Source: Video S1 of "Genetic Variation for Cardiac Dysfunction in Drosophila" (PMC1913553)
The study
The authors survey inbred wild-type lines of Drosophila melanogaster, derived from a North Carolina peach orchard, for how the adult heart performs at different ages, using electrical pacing and high-speed filming of exposed hearts, together with genetic crosses.

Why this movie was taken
It is one of two example recordings of the heart of a one-week-old adult. The fly is anaesthetised, the head and ventral thorax are removed, and the abdominal heart tube (dorsal vessel) is exposed by dissecting away ventral tissue and fat in oxygenated artificial hemolymph, then left 20 minutes at room temperature. The line is not stated. Single greyscale view through a 10x dipping lens; no fluorescent marker is mentioned, and movement shows as changes in the position and darkness of the heart edges. The paper's recordings last 20 s at more than 100 frames per second, but the playback speed of this file is not stated and many of its frames are duplicates. No clock or scale bar.

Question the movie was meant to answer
How do the heart walls move over time, in timing, regularity and extent?

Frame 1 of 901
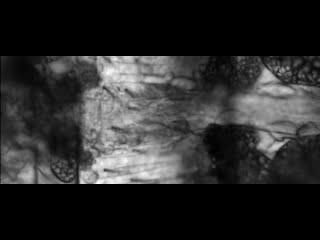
The fly's abdominal heart is a muscular tube lying under the dorsal cuticle, exposed here with the head and ventral thorax gone. In *Drosophila* generally, its wall is a single layer of paired cardiomyocytes whose mainly circular myofibrils squeeze the lumen. Paired ostia admit hemolymph, alary muscles and ventral longitudinal fibres support the tube, and large pericardial cells flank it. The beat is myogenic: the muscle generates its own rhythm, calcium entry triggers each contraction, and potassium currents help repolarise the cells for relaxation. With central input removed, the movie probes mostly that intrinsic pacing: how regularly the walls close, how far, and how fully they reopen.

The tube runs lengthwise, clearest where a pale band, probably lumen, passes between dark, granular masses that look like remaining fat body. Rounded cells against its lower edge are probably pericardial cells. Farther along, overlying fibres, probably the ventral longitudinal ones, and dark cuticular bristles obscure the walls, so that stretch is a poorer guide to diameter. The bristle shafts point toward the clear segment; adult abdominal bristles point from anterior to posterior (PMC2409322), so the bristled end is probably nearer the head. The pale band is open, but one frame cannot say whether this segment is relaxed, partway through a beat or arrested, nor give rate or the direction of contraction.

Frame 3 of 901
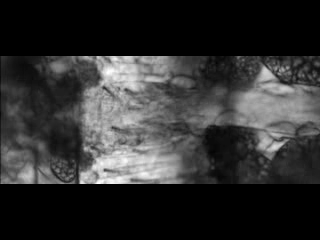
The heart is relaxing here, its wall moving outward as the cardiomyocytes lose tension. Between the fat body masses, both borders of the pale band shift outward by similar amounts, so the lumen widens by about 15%. Farther along, where rounded cells line the lower edge, that border hardly moves, and the reopening there comes mostly from the opposite wall. Frame 1 therefore caught a partly contracted tube.

Neighbouring tissue moves with it: a rounded cell beside the upper edge of the mid-heart, probably pericardial, looks plumper and lies farther out, and the streaked fibres over the tube look less drawn together. That fits a mechanically coupled heart, in which contraction pulls on its attachments and relaxation releases them. In fly hearts generally, elastic recoil and the alary muscles help reopen the tube once cytosolic calcium falls. Some apparent change may be tissue moving through focus, and with only two samples the beat's rate, full amplitude and direction remain unknown.

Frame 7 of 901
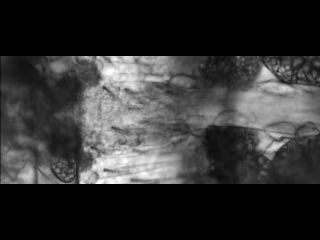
The heart appears to be finishing its relaxation and settling into an open, diastolic state. The upper wall, with the lens-shaped, probably pericardial, cell attached to it, eases outward slightly more between the fat body masses, while the lower border and its rounded cells stay almost still. Nearly all of this small movement comes at the start of the interval, after which the lumen holds its width. The outward movement is therefore slowing, as expected when tension in the cardiomyocytes has mostly gone and the stretched supports approach their resting length.

In mid-heart, an oval outline beside the lower edge becomes clearer, probably a pericardial cell or a fold of wall brought into focus as the tissue slackens.

This supports the earlier reading of relaxation. The hold may be the normal rest between beats, but duplicated frames could exaggerate it, and no new contraction has begun to show how long the pause lasts.

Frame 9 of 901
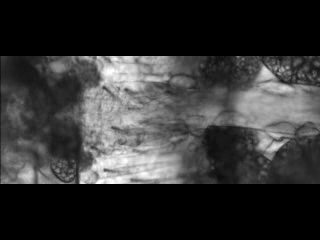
The observed heart segment stays in its open, relaxed state. Between the fat body masses, both borders of the lumen and the lens-shaped, probably pericardial, cell on the upper wall hold almost exactly where they were, so the cardiomyocytes there have not visibly begun another contraction. This extends the diastolic hold, though duplicated frames mean its true length is still unknown.

The clearest movement is in the dark, thick tissue at the far end of the preparation, beyond the bristled stretch, where pale patches shift and change shape in one quick step. That tissue may be tugged by heart or body-wall muscle out of clear view, or it may be moving on its own. It could also mark a beat starting at that end: a much fainter shift shows in the part of the bristled stretch nearest that tissue. No wall is resolved there, though, and no wave has reached the clear segment. In mid-heart, the oval outline beside the lower edge is unchanged, which also fits a wall still at rest.

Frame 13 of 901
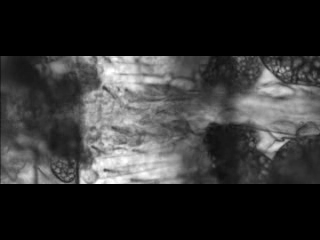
The heart has begun a new contraction, ending the diastolic hold. Between the fat body masses, the upper wall and its lens-shaped, probably pericardial, cell move inward, and the lower wall beside the dark fat body rises by about as much, so the lumen narrows from both sides by roughly a fifth of its open width. In mid-heart, the streaked fibres bunch into lengthwise dark lines, and the domed outline on the lower wall fades, as expected if circular myofibrils are shortening and pulling attached tissue with them.

The order is informative: the far-end tissue shifted first, the bristled stretch then changed abruptly, and the clear segment is still narrowing as that stretch partly regains its earlier texture. This strengthens the possibility, left open last time, that the beat began at that end and travelled along the tube, probably by electrical coupling between cardiomyocytes. Near-simultaneous contraction with unequal mechanical pull remains possible, because focus changes obscure the bristled walls.

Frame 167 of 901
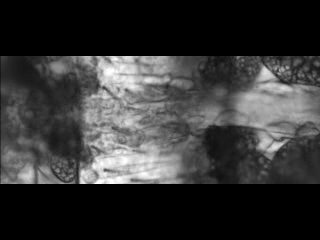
The heart is still beating with much the same pattern, and at this moment another beat is under way in the bristled stretch, ahead of the clear segment. Over the latest cycle, tissue in the bristled stretch bunches into lengthwise lines while the lumen between the fat body masses is still open. That lumen then narrows briefly, its two walls moving inward by similar amounts, and both regions soon relax and hold through most of the cycle. Now the bristled stretch has bunched again while the clear lumen remains wide.

The same order recurs in each of the twelve beats since frame 13, which strengthens the case for a wave travelling toward the clear segment, probably as excitation passes between coupled cardiomyocytes. It makes simultaneous contraction less likely, though focus changes still obscure the bristled walls.

The resting width and contraction extent of the clear segment look little changed, with no sign of arrest or sustained contracture. Beats follow one another every 11 to 13 frames with none missed, suggesting steady pacing. The unknown playback speed still prevents a rate in beats per second.

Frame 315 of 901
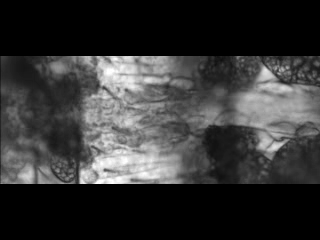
The heart is sustaining the same beat many cycles later, with no visible rundown. The bristled stretch is again drawn into lengthwise lines while the clear lumen is wide, almost the same state as last time. In the latest cycle, that bunching again came first. The clear segment then narrowed briefly from both sides, and both regions slackened and held for about half the cycle before the next beat began.

The twelve beats since frame 167 follow one another every 11 to 13 frames, like the first ones, with none missed and the same order along the tube each time. That strengthens the case for a stable myogenic pacemaker. The clear segment's open width and partial narrowing are also little changed. Its cardiomyocytes are therefore probably still clearing calcium and repolarising fully between beats, since a failure to do so should leave the wall tonically narrowed or shorten the rest. Duplicated frames blur the exact phase lengths.

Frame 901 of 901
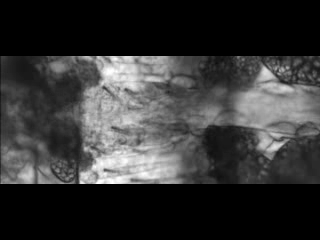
The heart ends the movie relaxed, having just completed another beat in the usual order. The bristled stretch bunches into lengthwise lines while the clear lumen is still fully open. Both regions are then contracted together, the lumen narrowing from both sides by about a fifth. The bristled stretch slackens first, while the lumen is only about halfway reopened, and the clear segment regains its usual width last.

The overlap means that the wave crosses the region faster than one contraction lasts. Across the 49 beats since frame 315 the clear segment always starts after the bristled stretch, on average by about a tenth of a cycle. Neither a reversal nor a missed beat appears, and intervals stay between about 10 and 14 frames. The bristles, anchored in cuticle, stay in place as the soft tissue slackens, so the movement comes from heart and attached muscle rather than from a shift of the whole abdomen.

Full reopening after so many beats, to within about 1% of the width held early on, argues against progressive contracture. Probably the cardiomyocytes still clear calcium promptly, and elastic supports restore the tube. The absolute rate and diameter remain unmeasured, and small beat-to-beat timing differences are near the limit of the frame sampling.

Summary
The exposed fly heart beats by itself: coupled cardiomyocytes contract the tube, then it reopens, probably as calcium is cleared and elastic supports recoil. At frame 1 the segment between the fat body masses was partly contracted. It widened by frame 7, held open at frame 9, and narrowed again by frame 13. In every beat the far-end tissue moved first, then the bristled stretch, then the clear segment, which is strong evidence for a travelling wave. About 75 beats fill the 901 frames, one roughly every 12, with no pause, arrest, reversal or lasting contracture. The far-end tissue therefore moves at the beat rhythm rather than independently. At frame 901 the heart was again relaxed and close to its frame 7 state. The sustained rhythm without central input fits myogenic pacing, although this movie does not exclude remaining peripheral nerve activity.

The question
The movie answers most of this. Timing and regularity are clear: beats come every 10 to 14 frames (mean about 12.2, standard deviation about 0.6, part of it from frame sampling), with none missed. Each cycle has a brief contraction and a rest of about half the cycle (frames 7 to 13, and the cycle before 315). By contrast, the study's abnormal example alternates still periods with brief bouts of movement and two prolonged ones. As for extent, the clear segment narrows by about 20% of its open width between the fat body masses, from both sides, and its open and contracted widths stay steady from start to end. Frame sampling may miss the deepest point, and fat body shades that border, so this is not a calibrated fractional shortening. Without a known playback speed or scale, beats per second and absolute diameters are unavailable.

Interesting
1. The wave always runs from the bristled end to the clear segment, which starts about a tenth of a cycle after the bristled stretch. The bristles point toward the clear segment, and adult abdominal bristles point backward (PMC2409322), so the wave probably runs from front to back, a retrograde beat. Intact adult flies periodically reverse the direction of heartbeat peristalsis (PMC5362267); here it never reversed, so a pacemaker near the front may dominate. Confidence is good for the order, moderate for the anatomical direction, low for the pacemaker. Calcium imaging with a cardiac GCaMP along the whole tube could test it.

2. Wall movement differs along the clear segment. Beside the fat body, upper and lower walls move in equally, but farther along, where rounded cells line the lower edge, that border barely moves while the opposite wall still does. Attachments or those cells may restrain it, or its muscle may contract less; tilt is another explanation. Confidence is good for the movement, low for the cause. Freeing the remaining attachments, or cross-sectional imaging by optical coherence tomography, could separate these.

3. A domed outline on the lower wall is clear when the segment is open (frames 7, 167, 901) and fades in contraction (frame 13). It may be a pericardial cell, a wall fold, or an ostial or valve cell changing shape. Confidence in its identity is low. Cell-type-specific fluorescent markers with a focal series could identify it.

